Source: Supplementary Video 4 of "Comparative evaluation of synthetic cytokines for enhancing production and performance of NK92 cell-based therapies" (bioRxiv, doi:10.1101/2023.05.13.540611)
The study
The authors engineer NK92, a human natural killer-like cell line, to express membrane-bound or soluble synthetic cytokines, and compare how the different lines grow and how they act on K562 tumour cells in culture.

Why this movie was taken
It belongs to a set of time-lapse killing assays and is the condition listed as "K562 only", with no NK92 listed as added. K562 is a human leukaemia line (the paper calls it B cell lymphoma), grown in suspension and here made to express the red fluorescent protein mScarlet-I. DAPI (3 µM) is in the medium and marks cells that have lost membrane integrity; it is presumably the blue channel. Green is presumably the channel used for NK92 in the companion movies; the file has no colour key. Single field in a 96-well plate, 10x objective, no scale bar. The printed clock runs from 0h00m to 4h00m; the methods give imaging every 5 min, but the file has 25 frames, so about 10 min apart.

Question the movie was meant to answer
What happens to the number, position and DAPI staining of K562 cells over 4 h when they are cultured without NK92?

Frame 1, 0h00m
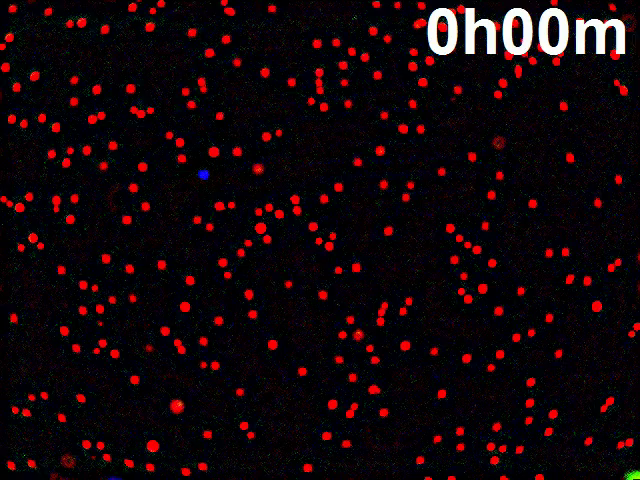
K562 cells are human leukaemia cells, derived from a chronic myeloid leukaemia in blast crisis despite the paper's B-cell label. They grow unattached, so each settles on the well floor as a sphere. Other work shows that they carry very little MHC class I, the signal that normally restrains natural killer cells, which makes them standard NK targets. Here no NK92 is listed as added, so the movie probes what K562 does by itself: its spontaneous death, division and drift, the baseline for reading killing in the companion movies. Living cells make and retain mScarlet-I, while their intact membranes exclude DAPI; a ruptured cell admits DAPI to its DNA and can leak its fluorescent protein.

At the start the population is overwhelmingly intact: a few hundred round, mScarlet-I-bright cells lie scattered singly or in small groups, and almost none stain with DAPI. One clear DAPI-positive cell has no visible mScarlet-I, so it probably died and emptied before filming; another signal sits at the lower edge. Touching pairs may be recent daughters or chance neighbours. A few faint, ring-like cells probably float above focus. The lone signal in the presumed NK92 channel, at a corner, cannot be identified. With a typical doubling time near a day, I would expect only modest growth in four hours.

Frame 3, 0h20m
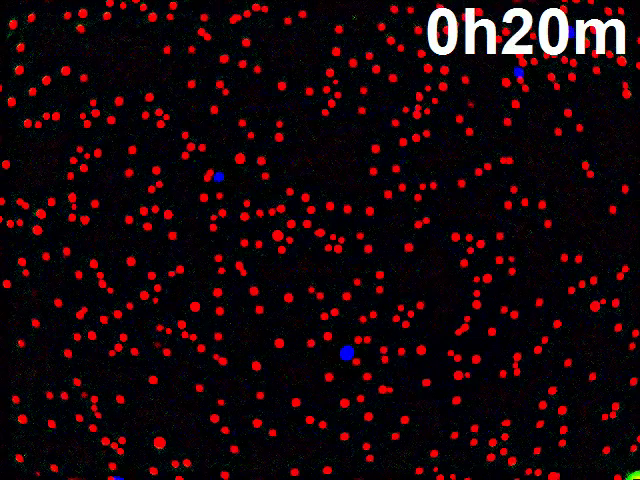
K562 cells are still settling onto the well floor, so the population in focus grows far faster than division could explain. Intact, mScarlet-I-bright cells become more numerous by about half in 20 minutes, from roughly 275 to 415, and most of the gain comes in the first ten, against a typical doubling time near a day. Newcomers appear in open gaps and many are small, and the faint, ring-like cells have largely gone, as expected if floating cells sank into focus. The first frame is therefore an incomplete baseline for cell number.

Cells across the whole field, on both sides of centre, drift together in one direction by about one cell diameter per ten minutes, while the corner object stays put; this suggests fluid still moving in the well rather than crawling or stage movement.

Three more clearly DAPI-positive cells are now in view, one unusually large, perhaps a swollen corpse. None shows a visible transition from mScarlet-I to DAPI, so they were probably already dead when they settled or drifted in, though a death between frames remains possible.

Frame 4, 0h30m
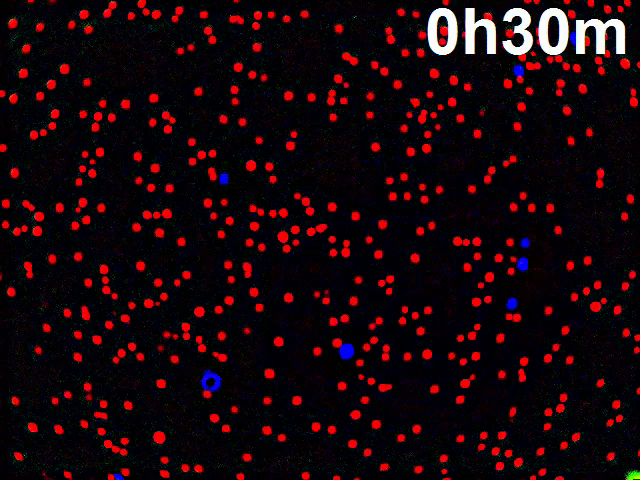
Dead K562 cells are probably still reaching the floor after most living ones have landed. The intact population hardly changes now, while DAPI-positive cells in view rise from about five to nine. Three of the four newcomers lie right of centre, where no cell sat before, and the intact neighbours there can still be matched to mScarlet-I-bright cells from ten minutes earlier. That favours already permeable cells settling or drifting in over fresh deaths on the spot. The fourth is a broad DAPI ring with a dark centre, most likely a corpse still above focus. None of the newcomers holds measurable mScarlet-I, so they had already lost their protein.

Living cells across the field keep drifting together by nearly a cell diameter, whereas the largest corpse hardly moves. For the killing assays, this means early DAPI counts partly measure delivery of dead cells, not the death rate, even without added NK92.

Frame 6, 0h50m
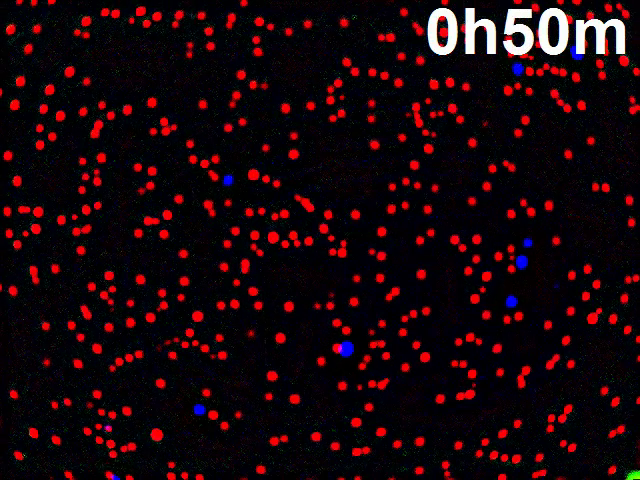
K562 deaths are not accelerating as the culture settles: clearly DAPI-positive cells stay at about nine, and the same ones can be followed. This plateau supports the view that delivery of dead cells drove much of the earlier rise. The broad DAPI ring has become a compact spot nearby, with most of the move complete by 0h40m and little afterward, as expected if a floating corpse was carried sideways while sinking and then landed.

One small body in the lower left now carries both mScarlet-I and DAPI. It lies where no cell was visible ten minutes earlier, while its neighbours can still be matched, so it probably arrived in this state. It could be a dying cell or fragment that has lost membrane integrity before losing all its protein, but a chance overlap is also possible. Beside the largest corpse, by contrast, an intact neighbour has come to overlap it, which is not a conversion.

The shared drift of intact cells falls from nearly a cell diameter to about a third of one per ten minutes, so the flow is weakening. No division can be identified confidently.

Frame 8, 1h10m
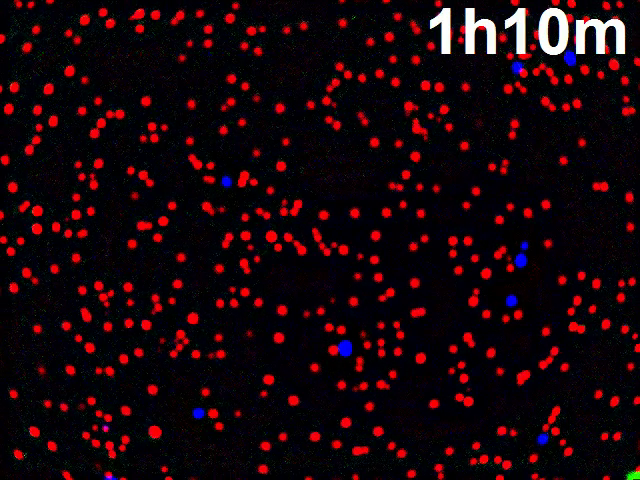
One K562 cell has probably divided, the first good candidate in this movie. Left of centre, beside a DAPI-positive corpse, an unusually large round cell elongates by 1h00m and becomes two smaller touching cells by 1h10m, both keeping mScarlet-I. That order and speed fit mitotic rounding followed by cytokinesis, although two stacked cells sliding apart could look similar.

Death remains rare: DAPI-positive cells go from about nine to ten. The newcomer appears by 1h00m at lower right, in a gap among intact cells that can broadly still be matched, so it probably arrived already permeable. The small body with both signals has persisted and moved with its neighbours, which weakens the chance-overlap explanation. The intact cell overlapping the largest corpse has separated from it, confirming that it was a neighbour.

Intact cells on both sides of the field now creep back the opposite way, on average by about a quarter of a cell diameter per ten minutes, so the drift has reversed rather than simply faded. Most corpses barely move, perhaps because dead cells stick to the floor.

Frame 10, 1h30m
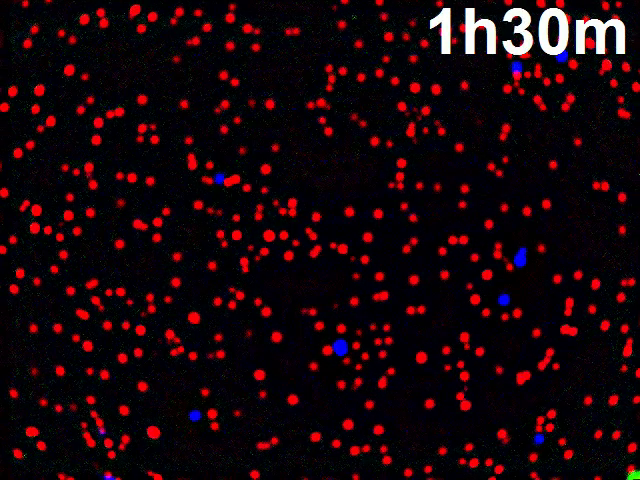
K562 membranes remain intact in nearly every cell over these 20 minutes. The roughly ten clear DAPI-positive cells are the same ones seen before, and no intact cell visibly converts. The double-signal body in the lower left, however, loses about a fifth of its mScarlet-I while its DAPI signal rises slightly, so it may be leaking protein slowly. Where an mScarlet-I-bright cell now overlaps a corpse near the top, it moved in from alongside, so the mixed signal is not a cell becoming permeable. Two neighbouring corpses right of centre have likewise come into contact without changing the count.

Several corpses now shift sideways with intact cells, so my suggestion that dead cells stick to the floor looks too general. Movement differs even between neighbours while the corner object stays fixed, favouring weak flow and uneven attachment over stage drift.

The probable daughters left of centre remain together as they shift toward the adjacent corpse, which is compatible with recent division but no proof. Another touching pair below centre separates while nearby cells come together, so contact alone is poor evidence of division.

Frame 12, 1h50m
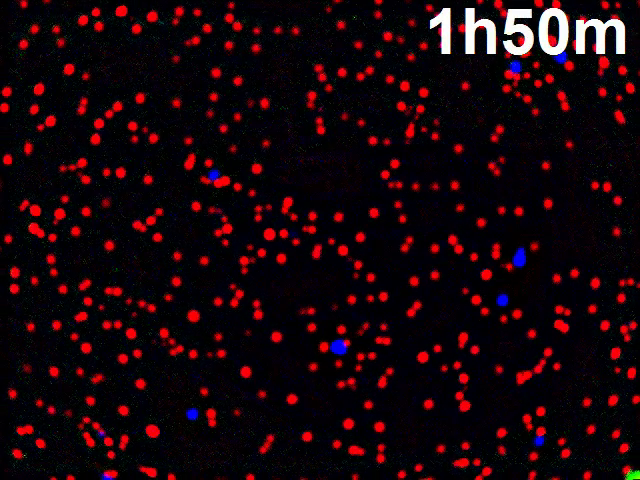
Two K562 cells in the lower left are probably dividing. In each, a fairly large single cell becomes two-lobed by 1h40m and a touching pair of smaller, mScarlet-I-bright cells by 1h50m. Two cells close enough to look like one at 1h30m could mimic this, but the repeated sequence fits cytokinesis in a population that keeps cycling.

Death stays rare: the same ten or so DAPI-positive cells persist. A small extra DAPI signal near the centre appears at 1h40m, and by 1h50m only a faint trace remains some way to its left. A cell newly permeable to DAPI should stay stained, so this is probably a fragment or dead cell passing through focus. Intact cells still abut the corpse near the top without taking up DAPI, while another now touches the largest corpse; these are encounters, not conversions.

Many cells drift leftward while some large neighbours barely move, further evidence for uneven attachment under weak flow. The earlier probable daughters still travel together beside their corpse.

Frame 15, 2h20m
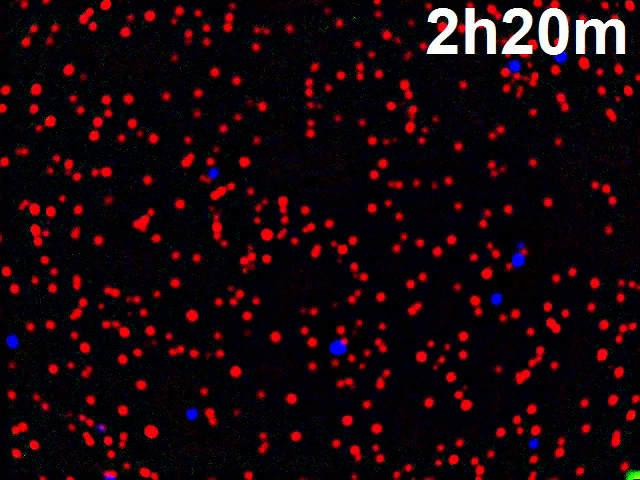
Living K562 cells are gathering into small clumps while almost all keep their membranes sealed. Left of centre, three mScarlet-I-bright cells close up into one compact group by 2h00m and hold it through 2h20m. The probable daughters leave the corpse but stay together, and a third cell joins them in a short chain. Weak flow probably brings the cells together and loose adhesion holds them. Such clumps can hide individual cells, so a simple count could miss growth. Near the left edge, a cell that stayed round and single for an hour has elongated and is two-lobed by 2h10m, another probable division.

One clear DAPI-positive cell is added, at the left edge by 2h00m. No mScarlet-I-bright cell sat there ten minutes earlier, so it probably drifted in already permeable. The double-signal body in the lower left brightens in DAPI by about a third while keeping some mScarlet-I. Of the two touching corpses right of centre, the smaller separates and dims as an intact cell moves alongside; it may be lifting out of focus or breaking down, but engulfment cannot be inferred.

Most cells now barely move; about a quarter still shift noticeably, mainly leftward, including the lower of the corpses right of centre, while the largest corpse stays put, as expected with uneven attachment.

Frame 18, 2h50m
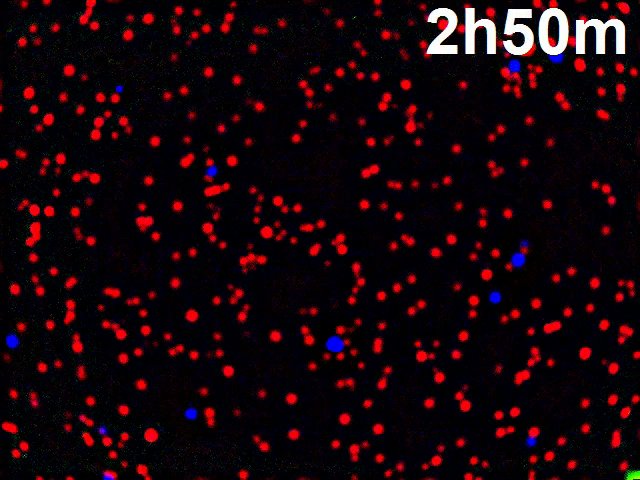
Almost every K562 cell still has a sealed membrane, so nearly three hours without added NK92 has brought little visible death. The exception is in the lower left: the double-signal body gains about a quarter more DAPI while its mScarlet-I keeps falling, as expected of a slowly failing membrane. By 2h50m an mScarlet-I-bright cell a short way from it shows a first faint DAPI signal. The established DAPI-positive cells persist, including the dim one right of centre. One small, sharp DAPI spot appears at upper left at 2h50m. A faint haze near there at 2h40m suggests a dead cell fragment sinking into focus, and no mScarlet-I-bright cell converts at that spot. Another tiny spot, upper centre, is present only at 2h40m, so it probably floated past. The intact cell touching the largest corpse has moved off it.

The clumps vary in strength. The chain containing the probable daughters swings round yet stays joined, whereas a neighbouring column of cells loosens; the compact trio turns as a unit, and only a fourth cell at its margin moves off. This fits weak cell–cell adhesion yielding to gentle flow. Just above centre, two separate cells come together into a pair, again showing that contact can mimic division. Toward the left, one round cell becomes two-lobed by 2h30m and two dim, touching bodies by 2h40m, a possible division, though focus is changing too.

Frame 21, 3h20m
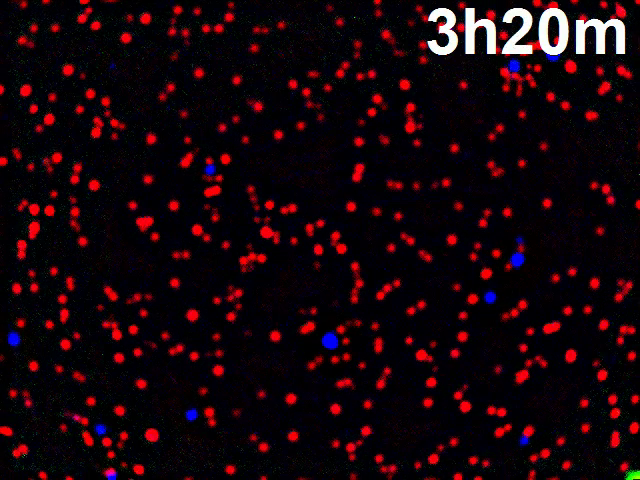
A K562 cell in the lower left has probably lost its membrane barrier, the clearest death in this movie so far. The double-signal body, which can be followed in place from earlier, still holds a trace of mScarlet-I at 2h50m. By 3h00m its DAPI signal has jumped by more than half to the size and brightness of the other corpses, and its mScarlet-I has fallen to background; it then stays unchanged to 3h20m. Simultaneous DNA staining and protein loss within ten minutes fit final rupture and argue against mere sinking into focus, which would brighten both signals. A nearby mScarlet-I-bright cell, touching another, is now also taking up DAPI, which rises steadily from 2h50m while its mScarlet-I is kept. Other established corpses persist, and most cells remain sealed.

Right of centre, a single round cell becomes two-lobed by 3h00m and two smaller cells by 3h10m, another good division candidate.

The upper-left DAPI spot moves away and almost vanishes, so it was a passing fragment rather than one settling. The largest corpse now shifts slightly, so it is not firmly anchored. Nearby, three intact cells draw into a chain.

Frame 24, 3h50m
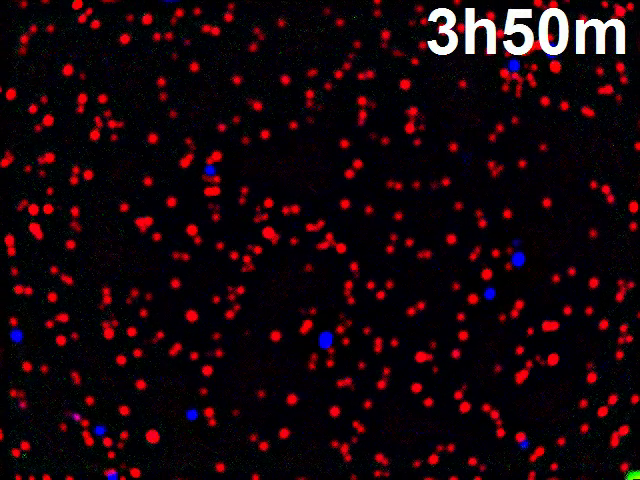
K562 cells remain almost entirely intact as the four hours near their end, but a second cell in the lower left is losing its membrane barrier. The mScarlet-I-bright cell near the new corpse nearly doubles its DAPI signal between 3h20m and 3h50m and stays attached to the same neighbour, so chance overlap is unlikely; most of its mScarlet-I is still inside, so it is probably an early or partial stage of the failure its neighbour has completed. That neighbouring corpse stays compact, stained and without visible mScarlet-I, as expected once membrane integrity is lost for good.

A DAPI-positive cell shows at the top edge, faintly at 3h40m and more strongly at 3h50m, so it may simply be drifting in. The smaller corpse right of centre dims further, still compatible with disintegration or lifting out of focus.

Below centre, near the lower edge, a cell that has stayed round and single for hours becomes two-lobed by 3h30m and two touching, smaller cells by 3h40m, a good division candidate. Living cells keep exchanging partners: the pair just above centre separates, two cells near the left edge meet, and the compact trio holds. Adhesion is therefore weak but uneven.

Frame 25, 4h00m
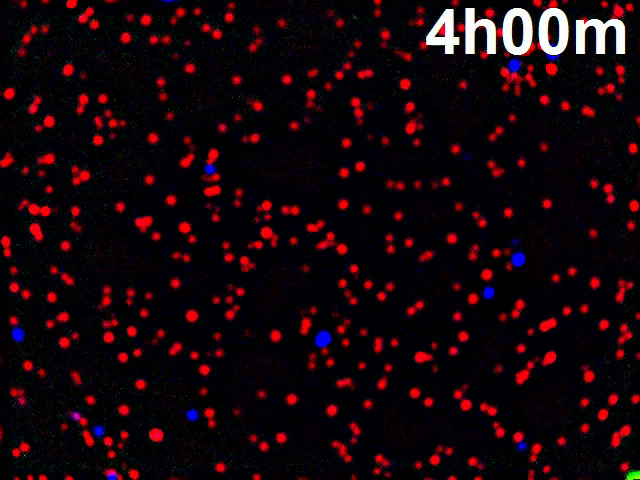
K562 cells end the four hours as they spent most of them: sealed, mScarlet-I-bright and loosely jostled by weak flow. In the last ten minutes no fully intact cell converts to DAPI staining, but the cell in the lower left that carries both labels stains more strongly still. The DAPI-positive cell at the top edge is still there, so it was not a momentary passer-by. The smaller corpse right of centre has faded to a faint remnant. The pair above centre moves farther apart while two cells to its left come together, so contacts are still reversible.

About fourteen DAPI-positive cells thus accompany roughly 370 intact ones, most having probably arrived already dead, with two probable deaths in view, one complete and one in progress. Without added NK92, neither culture nor 3 µM DAPI and imaging causes widespread membrane rupture, although early apoptosis would escape DAPI. Intact cells in view are about a tenth fewer than after settling, despite several probable divisions; overlap in clumps and dimming probably hide cells, since few new corpses appear. Other work reports K562 doubling in about 24 h (PMC6457364), which would predict several tens of new cells here, so this field cannot give a growth rate. The baseline should start after settling.

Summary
K562 leukaemia cells grow unattached, so their positions reflect settling, flow and weak contacts. Living cells retain mScarlet-I behind sealed membranes; a ruptured cell admits DAPI to its DNA and loses the protein. From 0h00m to 0h20m, intact cells in view rise by about half, far too fast for division, so they are mainly sinking into focus. DAPI-positive cells rise from one or two to about nine by 0h30m, mostly as apparent arrivals of already dead cells, then hold near ten through 1h50m. The whole field drifts together by about a cell diameter per ten minutes until 0h30m, reverses to a slow creep by 1h10m, and is nearly still from about 2h00m, some cells moving while neighbours stay. Small clumps form from about 2h00m; some part, some persist. Probable divisions appear around 1h10m, 1h50m (two), 2h10m, 3h10m and 3h40m, with a weaker candidate at 2h40m. The clearest death is a double-signal body that gains DAPI slowly from 0h50m and loses its last mScarlet-I between 2h50m and 3h00m; a second cell takes up DAPI from about 2h50m. At 4h00m almost every cell remains sealed.

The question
Without added NK92, K562 cells remain overwhelmingly DAPI-negative for four hours. Intact cells rise from about 275 to 420 by 0h30m, mainly through settling, then fall gradually to about 370, with too few new corpses to explain the loss. Clumping and dimming probably hide cells, so a fall of about a tenth in mScarlet-I counts is not by itself killing. Cells drift, meet and separate while the corner object stays fixed. DAPI-positive cells rise from one or two to about fourteen, mostly by 0h30m (compare 0h00m, 0h50m and 4h00m). Only two look like deaths in view. The movie clearly shows little membrane rupture, but only partly answers number: settling, drift, dimming and clumping confound rates, one field gives no replication, and early apoptosis escapes DAPI.

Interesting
1. One body carries DAPI together with mScarlet-I for two hours, its DAPI roughly doubling, before the remaining protein vanishes and DAPI jumps within ten minutes (2h50m to 3h00m). A second cell follows the first stage. The membrane may first leak small molecules while holding back a protein, then rupture. The sequence is well supported in one body; the mechanism is a guess. Imaging every minute with dyes of graded size and a caspase reporter would test it.

2. The smaller corpse right of centre dims from about 2h00m and is a faint remnant by 4h00m, while another corpse followed as comparison keeps its DAPI brightness, so general bleaching is unlikely. Its DNA may be degrading, which would make endpoint DAPI counts miss older deaths, or it may be leaving focus. The dimming is clear but its cause is not. Z-stacks with a second DNA dye and nuclease inhibition would separate these.

3. Neighbouring cells respond differently to the same apparent flow, and some clumps persist while others part. Adhesion may vary between cells, perhaps with integrin activity, and could affect encounters with NK cells. Uneven movement is well supported; the mechanism is a guess. Controlled flow with integrin blockade, compared with a non-adhesive coating, would test it.

